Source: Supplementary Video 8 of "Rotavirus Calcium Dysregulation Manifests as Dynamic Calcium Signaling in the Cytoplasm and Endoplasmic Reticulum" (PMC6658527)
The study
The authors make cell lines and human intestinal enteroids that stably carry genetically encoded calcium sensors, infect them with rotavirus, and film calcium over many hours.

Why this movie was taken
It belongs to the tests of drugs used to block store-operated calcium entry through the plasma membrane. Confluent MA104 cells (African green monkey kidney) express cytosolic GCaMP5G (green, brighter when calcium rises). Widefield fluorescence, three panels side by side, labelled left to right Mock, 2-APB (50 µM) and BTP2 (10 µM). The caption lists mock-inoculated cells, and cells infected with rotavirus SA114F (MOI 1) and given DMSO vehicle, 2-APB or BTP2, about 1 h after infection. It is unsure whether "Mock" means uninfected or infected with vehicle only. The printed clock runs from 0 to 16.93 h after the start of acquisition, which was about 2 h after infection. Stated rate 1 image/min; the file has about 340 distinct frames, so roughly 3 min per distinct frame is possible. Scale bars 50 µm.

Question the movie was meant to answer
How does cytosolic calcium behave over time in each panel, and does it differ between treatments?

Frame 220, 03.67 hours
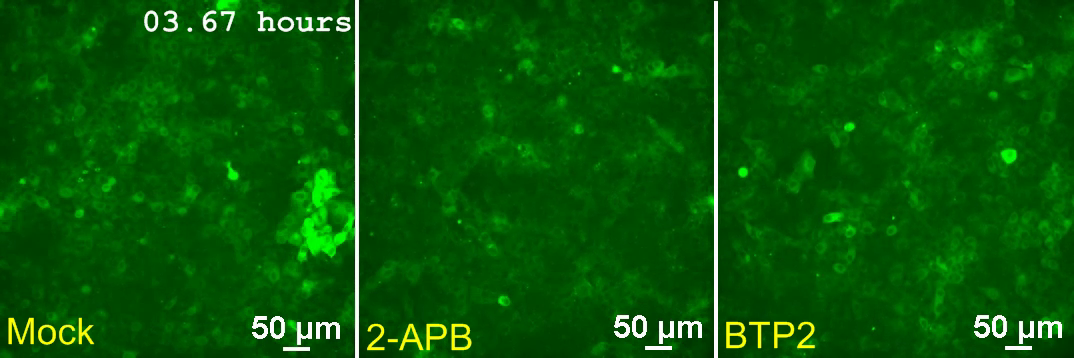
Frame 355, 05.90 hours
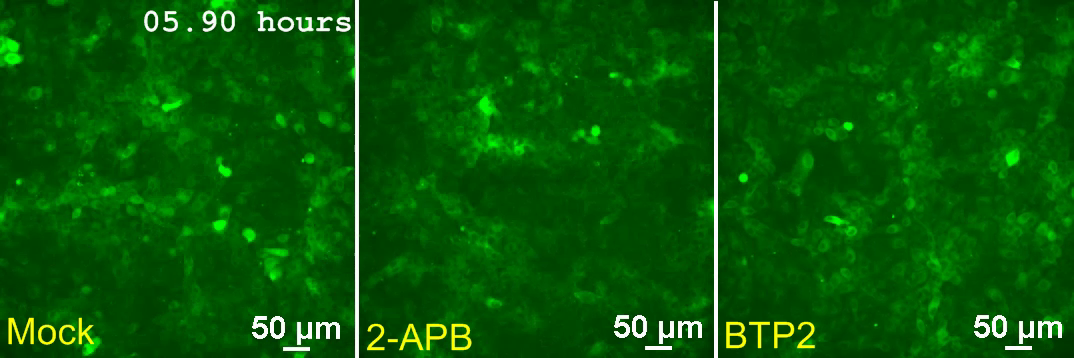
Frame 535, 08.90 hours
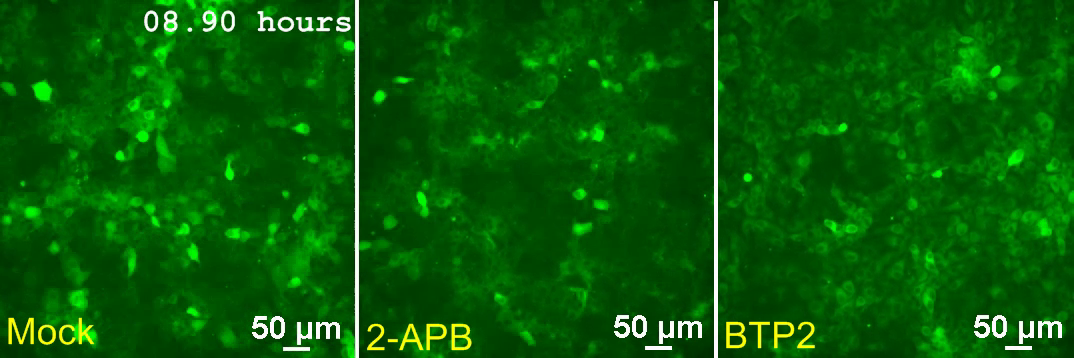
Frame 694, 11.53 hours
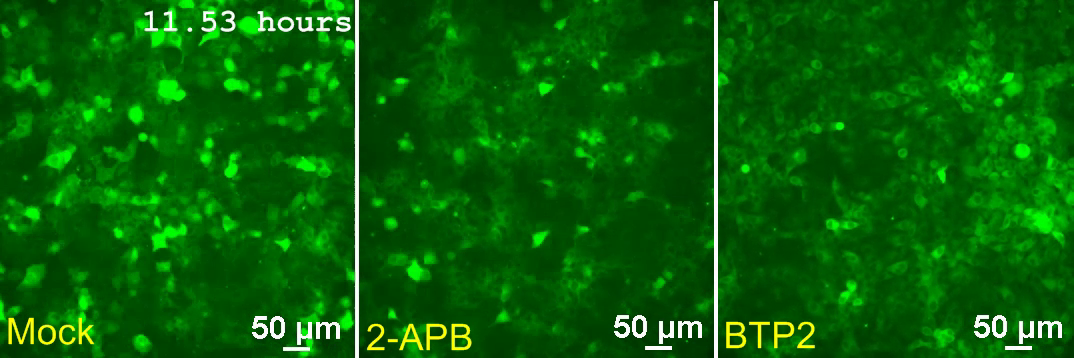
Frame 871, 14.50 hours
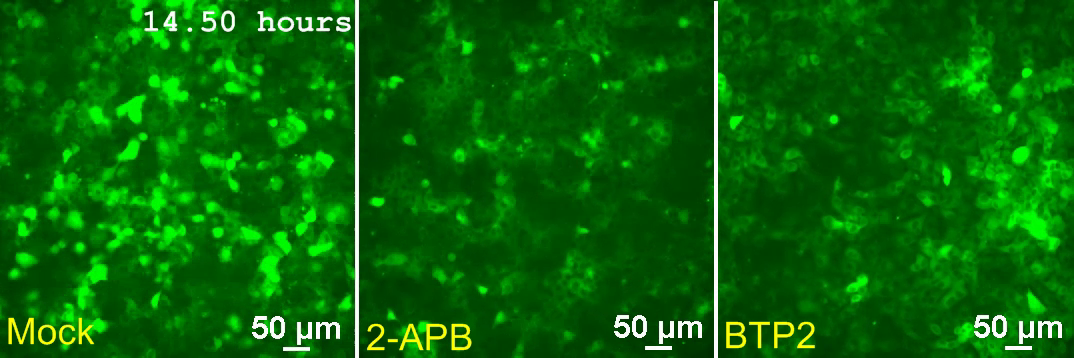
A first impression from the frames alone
Under BTP2 one cell goes from pulses to a late burst shared with its neighbour, then to a lasting plateau. Seen: the kymograph shows a few strong pulses at about frames 447-495, then many smaller, closely spaced pulses to about frame 640. A tight burst at about frames 650-675 extends into the adjacent cell. Pulsing then stops and the signal climbs smoothly to a plateau that lasts to the end. Established: BTP2 blocks store-operated entry, so repeated refilling and a plateau lasting hours are not simply expected. Inference: this cell may refill by a route BTP2 does not block (incomplete block, other channels, NSP4 effects at the plasma membrane) and then cross a threshold where leak outruns the pumps. The shared burst just before the plateau could mark that switch. The neighbour's slow brightening afterwards raises the possibility of a local hand-over of calcium, messenger or virus. It is one cell, and saturation could hide pulses on the plateau.

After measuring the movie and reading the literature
Calcium pulses precede saturation in few BTP2 cells
In one rotavirus-study field treated with the calcium-entry blocker BTP2, one cell pulsed for hours, its touching neighbours flashed in turn, and it then stayed at the display's brightest level; only 4 of 19 places that became lastingly bright in that field pulsed first, against 25 of 26 in an infected field without drug.

Three things cannot be settled on this file: calcium above the display ceiling, whether this cell is infected, and by which route its calcium enters. There is no viral stain, no calcium removal and no uninfected BTP2 field.

Rotavirus-infected cells fire calcium spikes for hours, and the authors ask whether store-operated entry feeds them. The first reader picked one cell under the blocker BTP2 that seemed to pulse, burst with a neighbour and stay high.

The sequence is in the pixels, in part. The cell sits near 157 grey levels until about frame 391, pulses to 205-238 up to 447, runs near the ceiling with dips until 647 and then stops dipping. The smaller pulses are partly clipped: the mean is already 232 of 255. The kymograph line is on the cell's flank, and the late band includes neighbours that merge with it. Edge pixels quieten after 681, but not fully.

The burst is a run of flashes in different touching neighbours: 12 of 18 frames, against a median of 0 and a maximum of 5 in equal rings. It does not reliably mark a switch. Neighbours also flashed three hours earlier and for hours later, and at two other abrupt jumps in the panel one cell had such a burst and one had only a single flash at the jump.

How usual is it? Without drug, pulses come before the plateau in 25 of 26 infected cells of Video 1, above the 169 of 400 expected at random places and times; its mock panel had no plateau. Figures 2A, 3D and 8A show spikes over a raised floor, and Supplementary Figure 1A shows spikes followed by a step. Under BTP2 the count goes the other way: only 4 of 19 plateau sites pulsed first and most rose smoothly. So I do not claim a usual course for BTP2 cells. I infer that this cell is one of a minority that behaved like untreated infected cells, which the residual entry and spikes in Figure 9 allow. A separate refilling route is possible and untested. Slow brightening of one neighbour began before the burst, which weakens a hand-over.

Small active groups are already in Figure 1E, and ADP-driven waves are described in PMC10790754. What is left as new is one BTP2 case. A by-product deserves a test: events over 600 px number 0 in BTP2, 236 in 2-APB and 774 in the panel labelled Mock. That is one field each, and fewer active cells or less virus could explain it.

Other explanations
1. Special non-store-operated refilling route (Orai3, TRP channels, NSP4 at the surface): about 10%. Needed tests (external calcium removal, Orai1 knockout) cannot be run on a movie. Fig 9B residual entry makes it unnecessary; PMC12172428 lists BTP2 off-targets (TRPC, TRPM4, drebrin).
2. Neighbour burst marks or triggers the switch: about 10%. For: 2 of 3 abrupt cells. Against: 1 of 3 has only a flash at the jump frame; the focal cell's neighbours co-fired 3 h earlier and for hours later.
3. Display ceiling, drift, sensor build-up or rounding: about 70% that it shapes the kymograph materially (clipped small pulses, smooth top, late band width); it does not explain 2-min jumps or flashes at different neighbours. No ratiometric control exists in this movie. This overlaps the best explanation rather than replacing it.
4. Hand-over of virus or calcium to the neighbour: about 5%. The upper-left neighbour rose from 104 to 180 between frames 400 and 640, before the burst, as did many distant sites.
5. Slow rise unrelated to infection for most BTP2 sites (growth, crowding, focus, drug effect): not excluded; there is no uninfected BTP2 field in the movie.

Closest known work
PMC6658527 (source, opened): nearest. Same cells, sensor and virus; spike-then-raised course without drug, small active groups, residual spikes under BTP2. Left as new: one BTP2 cell with neighbour flashes before a lasting ceiling.
PMC10790754 (mBio 2023, opened by passages): infected cells send intercellular waves by ADP and P2Y1, needing IP3 receptors. Same: an active cell recruiting neighbours. Differs: knockout; no BTP2 passage found.
PMC11740935 (Sci Adv 2025, searched inside): NSP4 conductance drives the waves; no BTP2 passage found.
PMC12172428 (J Virol 2025, opened by passages): BTP2 limits Tulane virus independently of store-operated entry; different virus.
PMC7891116 (abstract only, not opened) summarises the Science 2020 ADP-wave paper, which could not be opened.

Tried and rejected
Repeated frames: rejected; grouping by threes in a check gave no lower within-group difference. Drift alone: slow, cannot make 2-min flashes. Chance flashes around the focal cell: rejected by equal rings. 'Ordinary course' as a claim for BTP2 cells in general: came out against, 4 of 19, so dropped. Burst as a general forerunner: the earlier automatic rule picked 2 of 19 in BTP2, 0 of 3 in 2-APB, 0 of 54 in Mock (a poor test for steady dense spikers); the ring test gave 2 of 3 abrupt BTP2 cells. Pulses on the plateau from the halo: inconclusive, pixels partly belong to neighbours.

